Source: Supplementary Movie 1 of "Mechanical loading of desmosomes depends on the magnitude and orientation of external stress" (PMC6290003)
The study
The authors put FRET-based tension sensors into desmoplakin, the protein that connects desmosomes to intermediate filaments, and measure the forces it carries in cultured epithelial cells.

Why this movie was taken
It shows example pulling experiments. A glass micropipette is lowered until it pinches a cell against the glass, moved horizontally, held, and later withdrawn. Four examples play one after another, with title cards: (1) transmitted light and (2) mEYFP fluorescence of MDCK monolayers stably expressing the sensor DPI-TS; (3) transmitted light and (4) mCherry fluorescence of wild-type mouse epidermal keratinocytes (MEK) transiently expressing DPII-TS, so labelling may vary between cells. Fluorescence shows where the sensor is, not tension. In the last frame available, signal is dark on a light background. A coloured dot marks representative FRET acquisition times: grey before, green during, and another after the pull. Each example covers about four minutes; the printed clock appears to be min:s. Contrast is adjusted; the scale bar length is not given here.

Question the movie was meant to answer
How do the cell layer and its labelled junctions respond to the micropipette in each cell type, and how far does any response extend?

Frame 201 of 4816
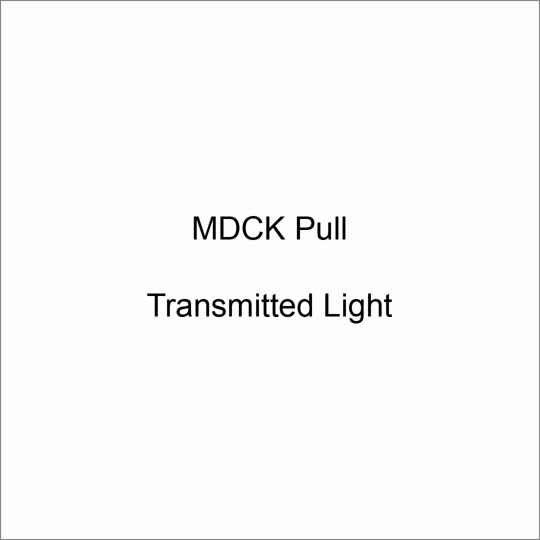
MDCK cells, a kidney epithelial line, grow as a continuous sheet in which each cell is tied to its neighbours by several junction types. Adherens junctions couple the contractile actin networks. Desmosomes couple the keratin networks: their cadherins (desmogleins and desmocollins) bridge the gap between cells, plakoglobin and plakophilins gather beneath the membrane, and desmoplakin links this plaque to keratin filaments. Keratin is slack and compliant at small strains but stiffens when stretched far, so desmosomes are widely thought to protect tissue mainly under external load, while actomyosin carries much of the everyday tension.

The pull tests that idea. A pipette pinching one cell and moving sideways should load its contacts, and the strain should pass from cell to cell, shared among junctions, cytoskeleton and adhesions to the glass. How far it spreads depends on that sharing: firm substrate anchorage would confine it, whereas strong cell-cell coupling would carry it further. DPI-TS sits in the desmoplakin link itself, but these images can report only deformation and sensor location, not force.

This frame is the title card for the MDCK transmitted-light example. No cells are visible yet, so the resting state of the monolayer, its confluence and its junctions cannot be judged.

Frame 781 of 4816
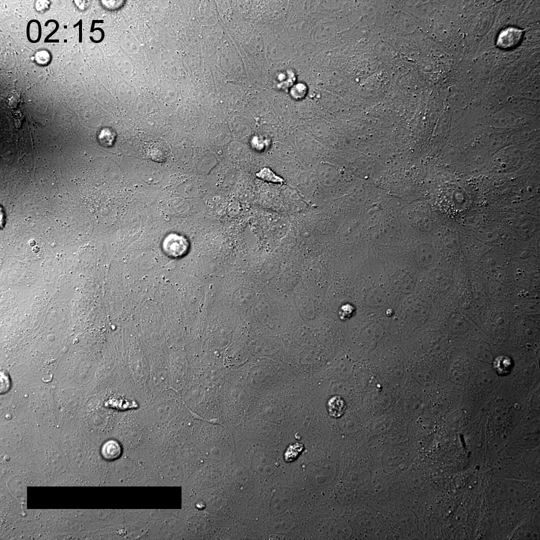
The MDCK sheet takes up the pull as a joined layer, then recoils quickly but incompletely. While the pipette drags the pinched cell through two to three cell widths, tissue ahead of it is compressed and buckles into raised folds, while cells behind are drawn into lines converging on the tip, a sign that strain crosses several cell contacts. Landmarks two to three cells behind the pinch follow by only about 4% of the pull, and more distant ones hold their place, probably because adhesions to the glass absorb load along the way.

The pipette leaves between 00:45 and 00:48. The folds drop back within seconds, and by 01:01 the stretch lines have largely relaxed, as expected if stretched actin and keratin networks store elastic energy. A small fold and a granular patch remain at 02:15. Within seconds of release a narrow, smooth-floored gap about half a cell long also opens inside that patch and stays open. The pinched cells have probably torn or thinned there, although a flattened cell edge could look similar. A rounded cell nearby shifted by about a tenth of its diameter toward the pull and crept part of the way back, hinting at slower viscous relaxation. No large tear opens, but junction integrity cannot be judged here.

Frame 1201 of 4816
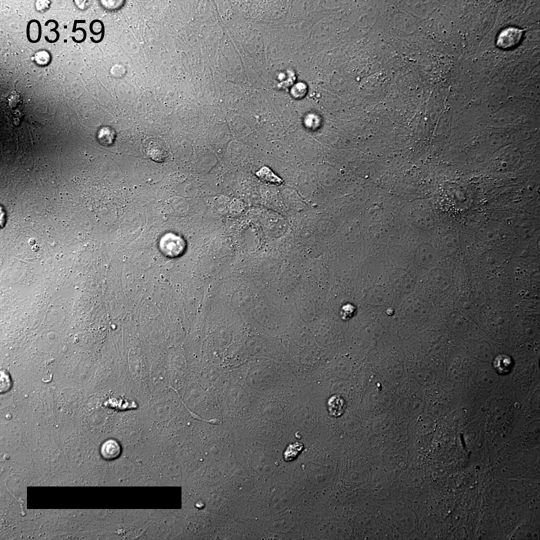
The MDCK sheet has reached a nearly steady shape: away from the pinch, nuclei and fine cell outlines keep their positions from 02:15 to 03:59. Most of the recoverable strain was therefore released earlier, and the post-pull FRET acquisition near 02:49 samples a sheet that has largely settled, although desmoplakin load could still change without visible movement.

At the pinch, the granular patch becomes smoother and rounded nuclei stand out more clearly, while the small smooth-floored gap neither closes nor widens clearly. The cells may be flattening and rebuilding their cortex, but clearer nuclei could equally mean swelling after membrane damage, or a slight change of height relative to focus. The damage does not visibly spread into neighbours.

One rounded cell drifts about two and a half diameters by 02:49 and then nearly stops, and another floats in near the pipette; these are probably loose cells carried by fluid. The slow creep of the rounded cell noted earlier is therefore weak evidence for viscous relaxation of the sheet.

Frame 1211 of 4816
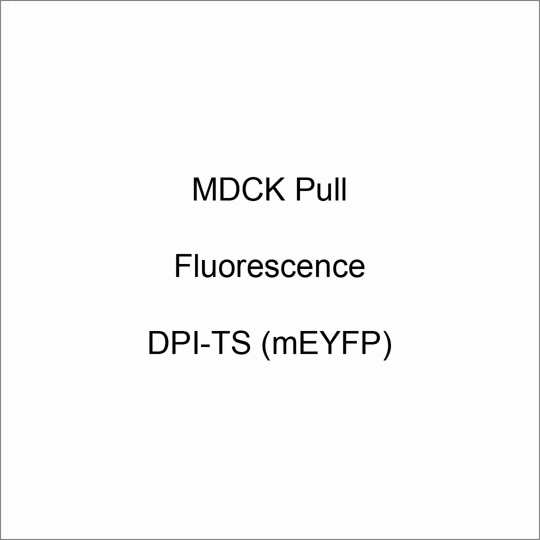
No cells are visible on this title card, so it adds nothing to the recoil and settling already seen; it only introduces the MDCK pull through mEYFP in DPI-TS.

The new label addresses what transmitted light could not: where the junctions go when the sheet deforms. Desmoplakin's N-terminal end binds plakoglobin and plakophilins in the desmosomal plaque, and its C-terminal end binds keratin, with a long coiled-coil rod between them in isoform I. A correctly incorporated sensor should therefore mark cell borders, often as closely spaced puncta, alongside some unassembled cytoplasmic protein.

Borders that stretch and return without gaps would suggest that desmosomes stay attached through the pull, whereas a border splitting into two labelled edges would suggest separation. Dimming alone would be ambiguous, since folded tissue leaves focus and mEYFP can bleach. The card does not say whether this is the same pull as before, so the two examples should not be assumed to match cell for cell.

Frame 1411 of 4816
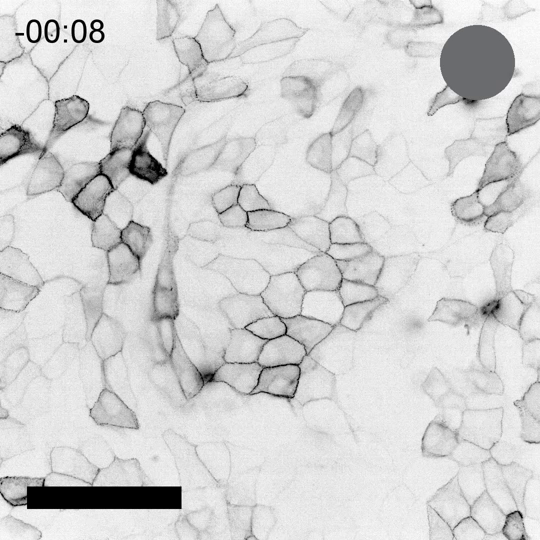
Before the pull, the MDCK cells carry DPI-TS mainly along their contacts, as thin, finely beaded borders. This fits sensor incorporated into rows of desmosomes, where desmoplakin can link plaque to keratin. A weaker haze fills many cell bodies but spares the nuclei, probably unassembled protein.

Expression varies widely even in this stable line. Blank areas need not be gaps, since the transmitted-light sheet looked continuous, so they probably hold low-expressing or out-of-focus cells. An isolated bright cell still has labelled edges, presumably its own half-desmosomes facing neighbours with mostly endogenous desmoplakin. This limits the separation test in my last note: two labelled edges would appear only where both neighbours express enough sensor.

The resting sheet is not uniform either. Compact polygons lie beside a strip of elongated cells, and some cells taper toward blurred, intense spots, possibly crowded or extruding cells. At −00:08, during the pre-pull FRET acquisition, these shapes should not be credited to the coming pull, although earlier pipette contact cannot be excluded.

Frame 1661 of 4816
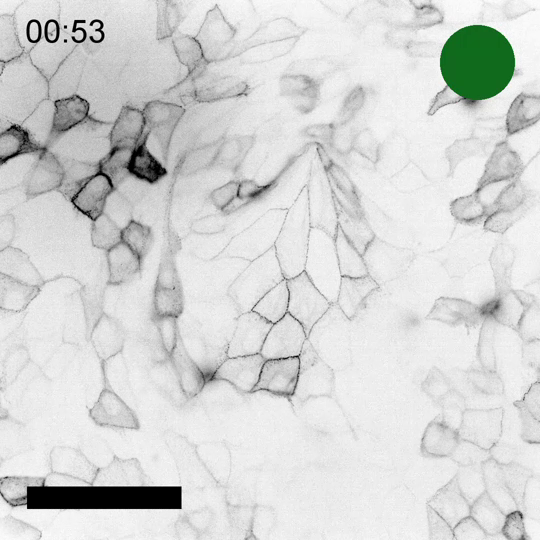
The MDCK cells behind the pipette are stretched as a connected patch, with their DPI-TS-labelled contacts carried along. Between 00:12 and 00:23 compact polygons become long wedges converging on the tip, the nearest roughly doubled in length. This is too fast for much junction rebuilding, so it is probably passive stretching of membrane, actin and keratin. Traceable borders stay single and keep their neighbours, arguing against wholesale separation, though small breaks or low-expressing contacts could escape notice.

Strain fades over about four to five cell rows: the brightly outlined cell at the far edge of the patch barely moves, and distant clusters keep their shape, supporting the earlier localized response. Cells ahead are squashed, and one at the flank is crushed into an intense streak, probably folded or overlapping membrane.

From 00:23 to 00:53 the shape hardly changes, so the FRET acquisition samples held strain, though force could relax invisibly. Fainter stretched borders may mean desmosomes spread farther apart, defocus or bleaching.

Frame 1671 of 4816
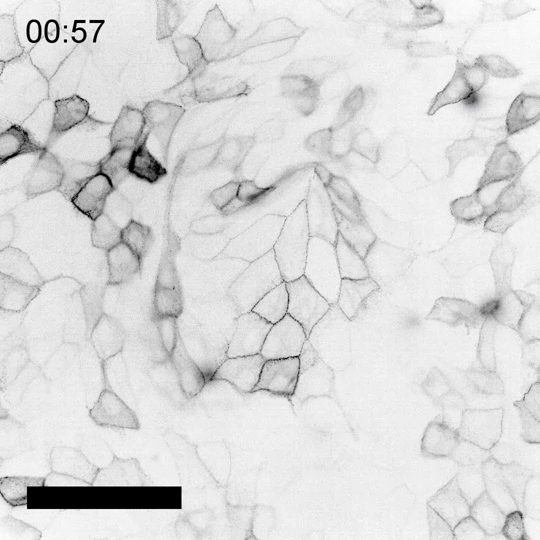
The stretched MDCK patch has begun to recoil: its tip holds still until 00:55, then springs back by somewhat less than a cell diameter by 00:57. The haze over one side of the field clears at the same time, which fits pipette withdrawal. The wedges nearest the tip shorten by roughly 15%, while cells three or four rows behind barely move, so elastic energy is released mostly where strain was greatest. Compressed cells just ahead open into rounder outlines, so much of their squashing was reversible.

Such speed points to passive recoil of stretched cortex, membrane and perhaps keratin, rather than active contraction or junction remodelling. Recovery is only partial: the borders still converge on a point and the crushed flank cell remains a streak, perhaps because slower viscous relaxation, new attachments to the glass or damage hold them. DPI-TS-labelled borders shorten as single, continuous lines between the same neighbours, further evidence against wholesale separation, though the load left on desmoplakin cannot be read here.

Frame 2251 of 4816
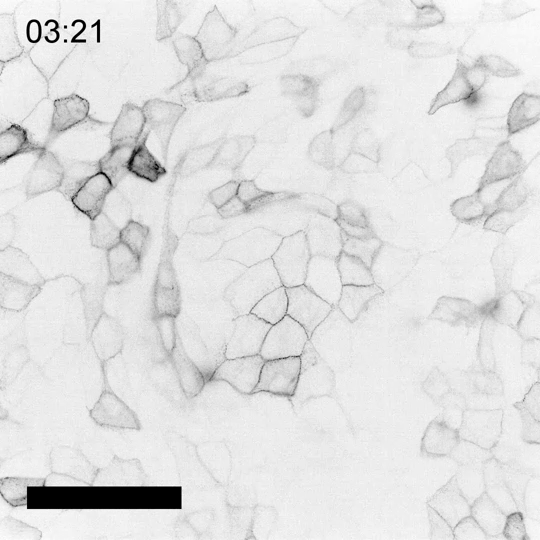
The MDCK patch finishes its recovery by slow, decelerating relaxation. After the initial spring-back, the former tip retreats by about another cell length, nearly half of it by 01:20 and most by 02:09, with slower creep thereafter. The leading wedges become blunt polygons, the crushed flank cell unfolds from its streak, and the cells ahead spread into the released space. This fits a viscoelastic sheet in which stored tension works against cytoplasmic drag, network rearrangement and substrate adhesions; active contraction could contribute. The retreat is not perfectly smooth: near 01:44 the cells at the former tip slip by about a tenth of a cell length within seconds while distant cells stay still, as if a stuck membrane or an attachment to the glass let go.

This is a separate pull from the transmitted-light one, where the pipette left about eight seconds earlier, but the labelled borders reveal the slow phase more clearly and restore the case for slow relaxation.

Traceable DPI-TS-labelled contacts remain single and keep their neighbours, so desmosomal contacts probably survived the cycle. An arched, crowded edge remains, suggesting residual deformation or damage. Distant cells dim too without moving, so fading probably reflects bleaching rather than desmoplakin loss. The acquisition near 02:56 samples an almost settled shape.

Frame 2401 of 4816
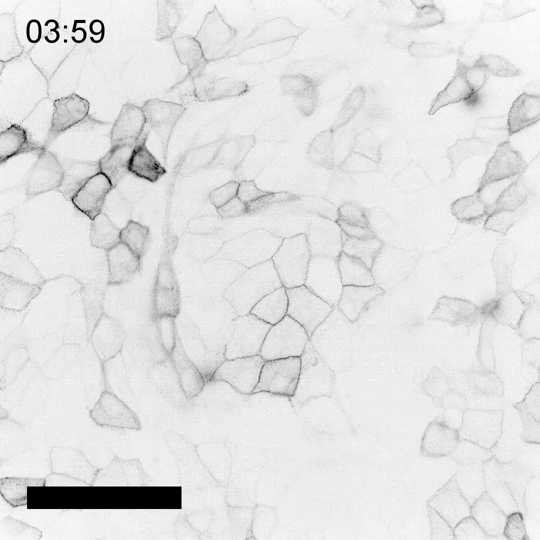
The MDCK sheet has nearly settled: from 03:21 to 03:59, most DPI-TS-labelled polygons behind the former tip keep their corners, lengths and neighbours. Only the leading cells still creep back, by about 2% of the original pull, so the slow relaxation is in its tail rather than finished. The arched, crowded edge is still there three minutes after release. Some of this leftover strain is therefore relaxing very slowly, while the rest may be held by rearranged cytoskeleton, new attachments to the glass or local damage. A nearly stationary outline means only that forces almost balance; desmoplakin could still carry load.

Another subtle change is in the flattened cell along that edge, whose diffuse band shortens while its beaded labelling becomes slightly clearer. It may be unfolding a little further, but faint outlines elsewhere also change sharpness, so a small focus shift is at least as likely.

Traceable labelled contacts remain single, with no delayed separation visible. For this MDCK example, the response is local, largely reversible and borne by cells that stay joined.

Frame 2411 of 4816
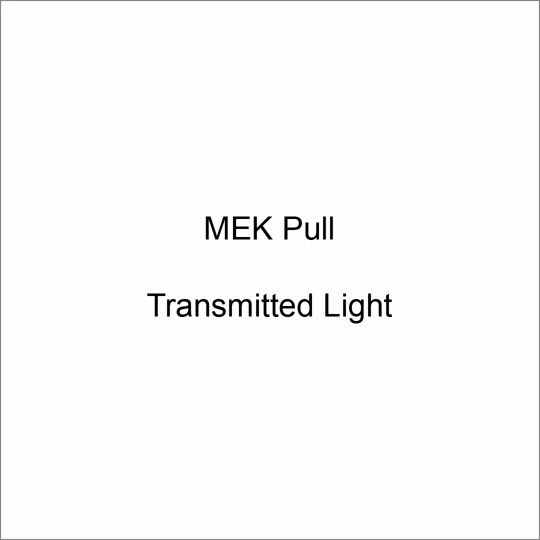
The experiment now moves from a kidney epithelium to mouse epidermal keratinocytes, but this card shows no cells, so it tells us nothing yet about their resting state or response.

Keratinocytes are the harder-loaded case in life: skin is routinely stretched, and these cells are known for dense keratin 5/14 bundles and abundant desmosomes. In culture, raised calcium lets their cadherins engage and desmosomes assemble; with time the contacts can mature into a strongly adhesive, calcium-independent state. If keratin and desmosomes dominate here, the pull might spread over more cells than the four to five rows seen in MDCK. Strong integrin anchorage to the substrate could equally confine it.

Transmitted light can show that reach, along with recoil and tearing, but not desmosomes. Any difference from MDCK will be hard to assign to cell type alone, since pull distance, pinch damage and confluence may also differ.

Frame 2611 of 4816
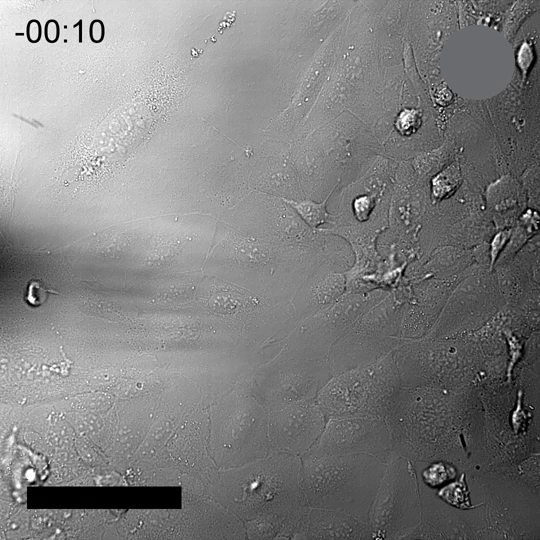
Before the pull, the MEK keratinocytes lie as a very flat, widely spread layer with large cell bodies, granules clustered around faint nuclei, and thin borders that can be followed between several neighbours. Such spreading probably reflects broad integrin anchorage to the glass, so a pull could be absorbed within few cells even if desmosomes are strong. Because these cells are large and uneven in size, reach should be judged by distance as well as by cell rows.

The layer is heterogeneous. Compact, refractile cells, some with spiky processes, seem to sit on or between the flat ones; they may be poorly attached, differentiating or dying, and could move without reporting strain in the sheet. Near the centre, concave edges between protrusions suggest resting contractile tension, though retraction could look similar.

At −00:10, during the pre-pull acquisition, a blurred shadow at one margin is probably the pipette above focus; borders beside it show no obvious convergence. Transmitted light cannot show whether desmosomes are mature.

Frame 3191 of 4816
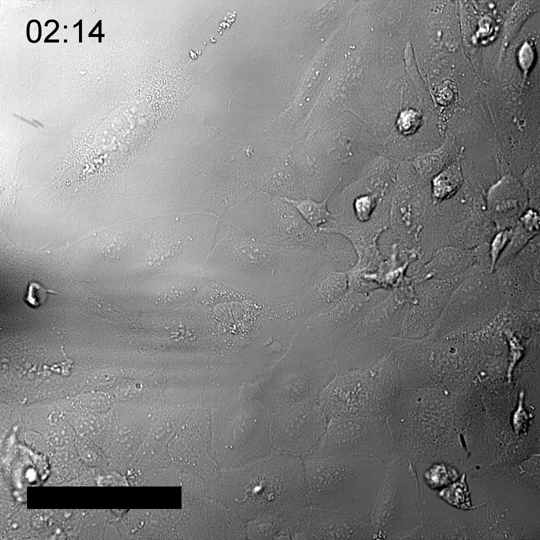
The keratinocyte layer absorbs most of the pull within roughly one cell of the pinch. At 00:15 the pipette is still blurred and the nearest nucleus keeps its oval shape; by 00:17 the tip clamps that cell and between 00:22 and 00:28 drags it by about one nuclear length. The nuclear region is drawn into a fan of creases converging on the tip, probably because the envelope is dragged directly and through the keratin and actin around it.

The pipette leaves just after 00:58, and by 01:00 the fan has shortened by about a quarter, a fast elastic recoil. It then hardly changes through 02:14, with granules scattered around it. This cell is therefore plastically deformed, injured or newly stuck to the glass.

The contact ahead of the pull responds too. While the pipette still holds, by about 00:49, a smooth round bulge appears beside this thin border; it enlarges after release and turns irregular by about 01:58. It is probably a bleb, membrane pushed off its cortex by pressure, though a lifted fold is possible. The border itself bends and shifts slightly over the same minute.

Beyond it, the concave edges, neighbouring polygons and refractile cells hold their places. That fits strong substrate anchorage in these flat cells, though the pull is short and weak cell-cell coupling could look similar. No large gap opens; desmosomes remain invisible here.

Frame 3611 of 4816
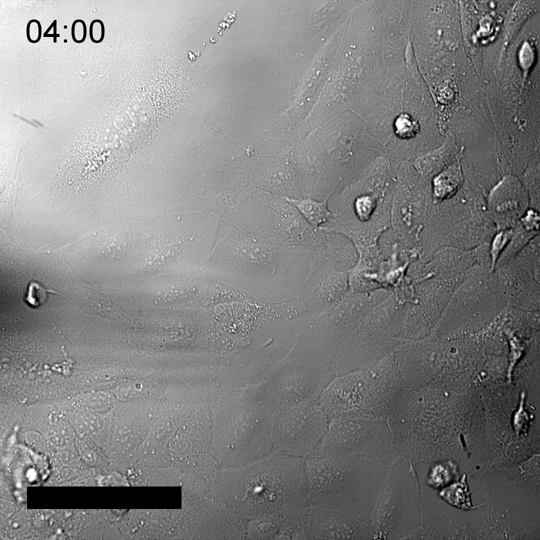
The keratinocyte layer holds most of its post-pull shape from 02:14 to 04:00. Neighbouring polygons, concave edges and the bent border ahead of the pull stay in place, with no delayed tearing or spread of damage. The creased nuclear region also remains fan-shaped three minutes after release, so its deformation is either plastic or held by new adhesions, a rearranged keratin-actin cage or injury. The round bulge beside the border does not last: it loses its outline and is gone by about 03:00, leaving the short dark line that was already beside it. That fits a bleb being retracted as cortex re-forms under its membrane, although granules around a nearby nucleus blur as well, so focus could contribute.

The clearest other change lies several cells away: a rounded, rough-surfaced cell shifts by about a fifth of its diameter and becomes more compact and refractile, within about ten seconds around 03:30. The flat cells beneath it do not move with it, so this is probably its own contraction, rounding or weak attachment rather than transmitted strain. A still outline does not show that desmoplakin is unloaded.

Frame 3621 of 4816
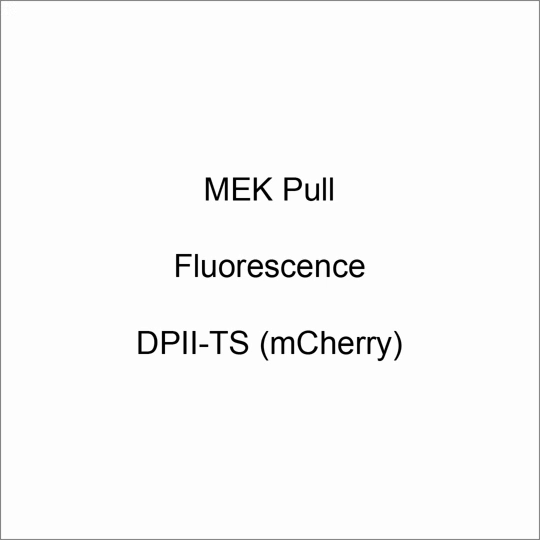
No keratinocytes are visible on this title card, so it leaves the near-static, locally creased layer as last described and only introduces the mCherry signal of DPII-TS.

The isoform differs from the MDCK example. Desmoplakin II arises by alternative splicing, which shortens the central rod to roughly a third of its length in isoform I but keeps the plaque-binding and keratin-binding ends. It is abundant in epidermis, and work in other keratinocytes suggests it matters for adhesion under strain. It should therefore still mark desmosomes, and the rod difference should not by itself change how far a pull spreads.

Transient expression will probably label scattered cells, often with excess cytoplasmic sensor, so unlabelled neighbours need not mean missing cells or junctions. The useful test is whether labelled contacts move beyond the roughly one-cell reach seen in transmitted light, where faint borders could have hidden small shifts. Whether this is the same pull is not stated.

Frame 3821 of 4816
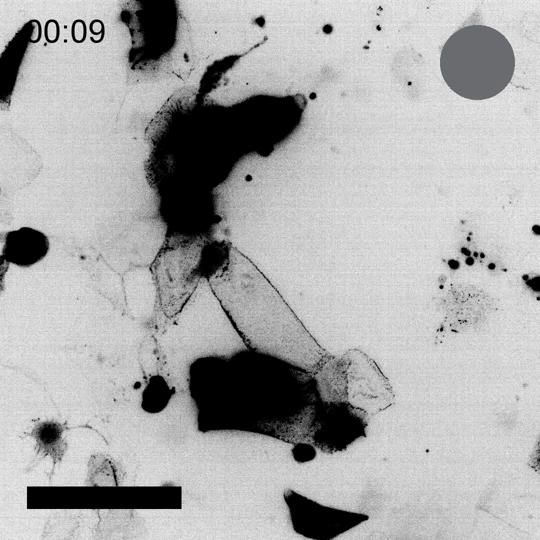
Before the pull, the keratinocytes that make moderate amounts of DPII-TS concentrate it in finely beaded borders, as expected if the shorter isoform joins rows of desmosomes. The grey acquisition dot suggests the clock reads −00:09, with its minus sign hidden by a bright cell. The clearest example is a long cell bridging two strong expressors: both its sides are nearly straight and beaded, one more heavily. That could mean denser desmosomes or sensor contributed by both neighbours. Straightness fits resting tension but does not prove it.

Transient expression makes a mosaic. The strongest expressors are filled to saturation, probably with excess unassembled sensor, so their contacts cannot be read. Blank areas beside labelled borders probably hold non-expressing neighbours, since transmitted light showed a layer. Rounded bright bodies may be loose or dying cells.

The long cell's borders offer a useful strain gauge, but separation from an unlabelled neighbour would be hard to see.

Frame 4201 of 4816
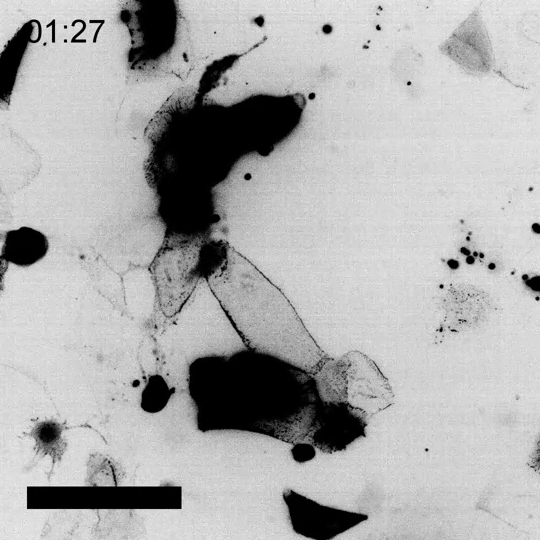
The pull reaches the long keratinocyte but hardly passes beyond it. The pipette appears as a faint pointed shadow by 00:11; its shaft crosses above the long cell and its tip lies just outside, in the unlabelled neighbour, which was presumably pinched. Between 00:18 and 00:22 the tip moves by about half the long cell's width, and the facing border bows after it into a kinked S, by roughly an eighth of that width or a quarter of the tip's movement. Desmosomes and adherens junctions probably pass this load into the long cell's cortex and keratin, although direct drag by the shaft cannot be excluded. The heavily beaded opposite border and the strong expressors at both ends hold their places. Visible strain thus fades within about one cell, probably because of substrate anchorage, although so short a pull would do the same.

The pipette leaves between 00:36 and 00:38. The border springs back a little at once, mostly at the sharp kink, then relaxes slowly, so that by 01:27 roughly half of its displacement has gone. This fast-then-slow return resembles the MDCK sheet and points to viscoelastic cortex and keratin rather than purely plastic bending. DPII-TS stays in one continuous beaded line through bending and return, so desmosomal plaques persist on the labelled side. Whether the unlabelled neighbour remains attached cannot be seen, nor can desmoplakin tension.

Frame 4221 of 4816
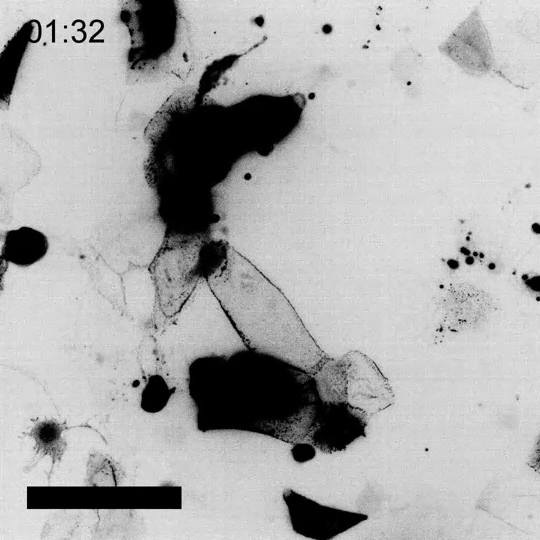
The keratinocytes barely change over these five seconds, because the long cell is now in the slow part of its recovery. Its border facing the unlabelled neighbour keeps a shallow S-bend, and the opposite, heavily beaded border and the strong expressors at its ends stay in place. The fast spring-back ended when the pipette left, almost a minute earlier, and relaxation that takes minutes moves the border too little to see in so short a window. A still border here therefore does not mean that the bend is fixed.

DPII-TS still forms a continuous beaded line along the bend. This fits plaques held in place by the cortex and keratin, and it shows no fresh gap in the labelled cell's half of the contact. Small apparent changes in the haze and beading elsewhere are no larger than the frame-to-frame variation, so they do not report sensor redistribution.

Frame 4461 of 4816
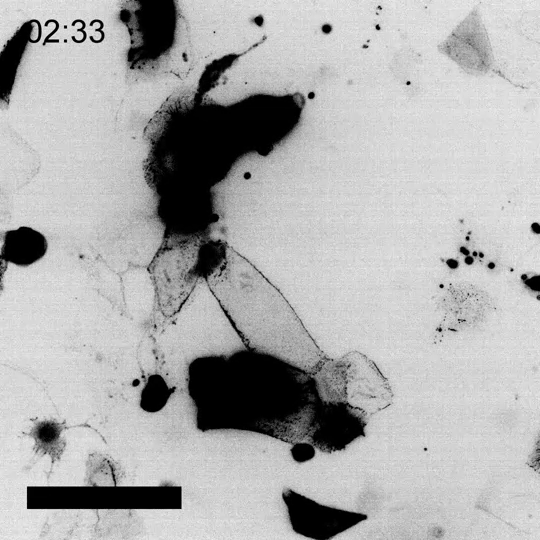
The long keratinocyte keeps relaxing, more slowly, for another minute. From 01:32 to 02:33 the S-bend of its border facing the unlabelled neighbour becomes shallower. By the end, its middle has recovered about three quarters of its displacement measured against the field, or about half measured against the border's own ends, which have themselves crept slightly inward. Its end contacts keep the same neighbours and the heavily beaded opposite border barely moves. With the pipette gone for about two minutes, this return must come from the cells: stored tension in cortex and keratin probably works against viscous drag and glass adhesions, and some active contraction could explain the slight inward creep. The time course is comparable with the slow phase in MDCK.

DPII-TS remains in a continuous beaded line along the border, so the labelled plaques neither disperse nor open a delayed gap. The faintest haze and contacts weaken slightly in cells that do not move, which fits bleaching better than loss of desmoplakin. The outline still cannot tell whether desmoplakin is loaded.

